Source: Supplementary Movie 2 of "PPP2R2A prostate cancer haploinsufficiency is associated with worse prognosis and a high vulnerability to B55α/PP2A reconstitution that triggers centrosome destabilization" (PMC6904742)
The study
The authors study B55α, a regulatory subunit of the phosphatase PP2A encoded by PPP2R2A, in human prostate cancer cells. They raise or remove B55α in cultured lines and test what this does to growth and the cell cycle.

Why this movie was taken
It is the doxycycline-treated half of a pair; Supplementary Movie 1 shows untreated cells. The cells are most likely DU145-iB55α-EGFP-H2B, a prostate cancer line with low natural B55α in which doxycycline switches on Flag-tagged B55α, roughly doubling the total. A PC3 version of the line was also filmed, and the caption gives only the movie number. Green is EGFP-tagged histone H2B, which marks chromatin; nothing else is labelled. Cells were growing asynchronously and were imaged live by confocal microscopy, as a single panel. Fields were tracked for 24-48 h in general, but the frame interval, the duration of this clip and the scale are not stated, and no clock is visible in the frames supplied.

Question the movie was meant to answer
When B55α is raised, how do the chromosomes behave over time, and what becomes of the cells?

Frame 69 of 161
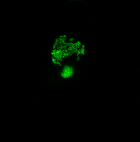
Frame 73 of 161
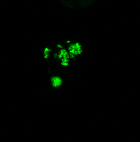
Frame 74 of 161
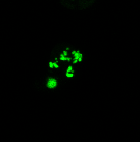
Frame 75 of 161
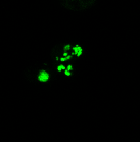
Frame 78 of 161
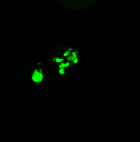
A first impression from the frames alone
Chromosomes switch abruptly from separate rods to fused clumps, and their layout at the switch becomes permanent. Seen: the upper cell still has many resolved specks at frame 69, coarser clusters at 73, thick smooth clumps at 74-77, then near-stillness. The lower cell made a comparable change at frames 64-66 but ended with one main body, where its chromosomes were already gathered. Known: chromosomes cluster at mitotic exit when Ki-67 changes behaviour (PMC8786303), and PP2A-B55 promotes exit dephosphorylation. Inference: a chromosome-surface switch to stickiness, perhaps driven by extra B55α as CDK1 falls, may occur without anaphase, with final form set by chromosome positions at that instant. Hypercondensation during early death is the rival.

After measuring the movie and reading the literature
Arrested chromosomes clump as the cells die
In the two prostate cancer cells followed in this film, both with extra B55α and both stuck in division for half a day or more, the chromosomes collapse into very dense clumps, which looks more like dying during division than like leaving it, although no marker of death was filmed.

The first reader saw chromosomes in two B55α-raised cells turn from specks into smooth clumps and proposed a stickiness switch like the one that gathers chromosomes when a cell leaves division. No marker of death or exit was filmed, so what follows on cause is inference from two cells.

The clumping is real in 2 of 2 cells. In the upper cell chromatin area falls from 658 px at frame 68 to 469 at 73 and about 355 by 76, mainly between 72 and 73, and the signal becomes denser rather than lost. The lower cell does this at frames 64-68. Clipped pixels exaggerate the smoothness but do not create it. The layout does not freeze at the switch: upper clumps rearrange until about frame 77, and the compact lower mass keeps moving until then.

Two comparisons with the untreated movie bear on exit versus death. In 4 of 4 control divisions free H2B leaves the cytoplasm within a frame of anaphase, as import into new nuclei would cause, and in the division measured for it chromosome density nearly halves. In both treated cells free H2B stays above a measured blur floor for 10-16 frames, and the chromatin stays dense for hours. The upper clumps also exceed that cell's own metaphase brightness. Outlines turn lobed and swell (by eye), and the upper label vanishes over frames 103-112.

Some results pull the other way. The cytoplasmic signal does reach the floor by about frame 100, and the clumps slowly enlarge and dim; dilution and swelling explain this, but slow import is possible. The lower body stays intact to the end, so its death is less certain. B55α-raised PC3 cultures contain hexaploid cells, so exit without division occurs in that line.

The paper already shows the event. Fig. 4d, second row, is this field, specks at 720 min and clumps at 780 min, and the legend says apoptosis. That match gives 15 min per frame, and about 13 h from late G2 to clumping. With Z-VAD, viability returns and cells decondense and enter G1 with faulty division, so exit chemistry may be starting as cells die; Ki-67 clustering at exit is known, but untested here. Arrest, scatter and death are known from other treatments.

What is added is small: compaction precedes stillness, there is no sign of prompt nuclear import, and the label is lost in one of two cells.

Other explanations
1. Ki-67/PP2A-B55 stickiness switch at exit without anaphase as the main cause, about 7%. For: clustering at CDK1 loss is established; cyclin B1 falls in nocodazole-released B55α-high PC3 cells; with Z-VAD, B55α-high cells form compact masses, then decondense and enter G1 with micronuclei. Against: no cytosolic H2B clearance for 10-16 frames, no normal decondensation, density above the cell's own metaphase (1 cell). Decisive test (Ki-67, CDK1) cannot be run here.
2. Slippage begins and the cell then dies, about 10%, more plausible for the lower cell. For: outlines spread at 82-97, late fall of cytoplasmic signal, slow enlargement of the clumps, hexaploid PC3 cells. Against: cytoplasmic H2B did not fall when clumping occurred.
3. Imaging artefact, about 2%. Clipping is real, but the two cells change at different times in one field, and area, peak density and motion all change; background is constant.
4. Light damage contributing to death: not excluded; the control with equal frame number divided repeatedly, though its exposure is not stated.

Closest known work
Nearest: PMC6904742 (source; opened). Same cells and same transition in Fig. 4d, called apoptosis. Left as new: only the kinetics in two cells (compaction before stillness, cytosolic H2B retained 10-16 frames, label loss in 1 of 2).
PMC8786303 (opened): Ki-67 collapse and chromosome clustering at mitotic exit, also when forced by flavopiridol. Same: separate chromosomes gather. Differs: a normal exit process, with decondensation after clustering.
PMC3492190 (opened, passages): cohesion fatigue in proTAME-treated HeLa; scattered chromosomes, long arrest, death. Same sequence, other cause; no clump kinetics in the passages read.
PMC2752188 (opened in part): kinesin-5 inhibitor on H2B-GFP HeLa; arrest then apoptosis; no clump kinetics in the part read.
PMC3154265 (opened, passages): mitotic death without caspases or chromatin condensation after centrosome overduplication; a contrasting case.
Abstracts only: PMC4868679, PMC9520339, PMC6880427 (death in mitosis versus slippage); PMC10353892 (PP2A-B55 and envelope reassembly in Drosophila).
PMC7666080, the primary Ki-67 clustering paper, was not available.

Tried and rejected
Layout fixed at the switch: 0 of 2 cells. Prompt nuclear reformation: tested by cytosolic H2B (4 of 4 control divisions positive, 0 of 2 treated cells) and by decondensation rate. Bleaching: rejected, the neighbour kept its signal. Saturation as sole cause of smoothness: rejected, partial contributor. Blur as sole cause of the cytoplasmic signal: rejected, but it makes up about 1.5 of 2.1-2.5. Treated interphase cells have a higher baseline (1.1-1.6) than control ones (about 0.8), so absolute levels are not compared between movies, only falls within a cell. Threshold-based halo area dropped because late halos fall below its cutoff. Corner cell: cannot be tracked. Masks merge when the two cells touch (frames 58, 65, 67, 69-72), so those frames were not used for upper-cell area.

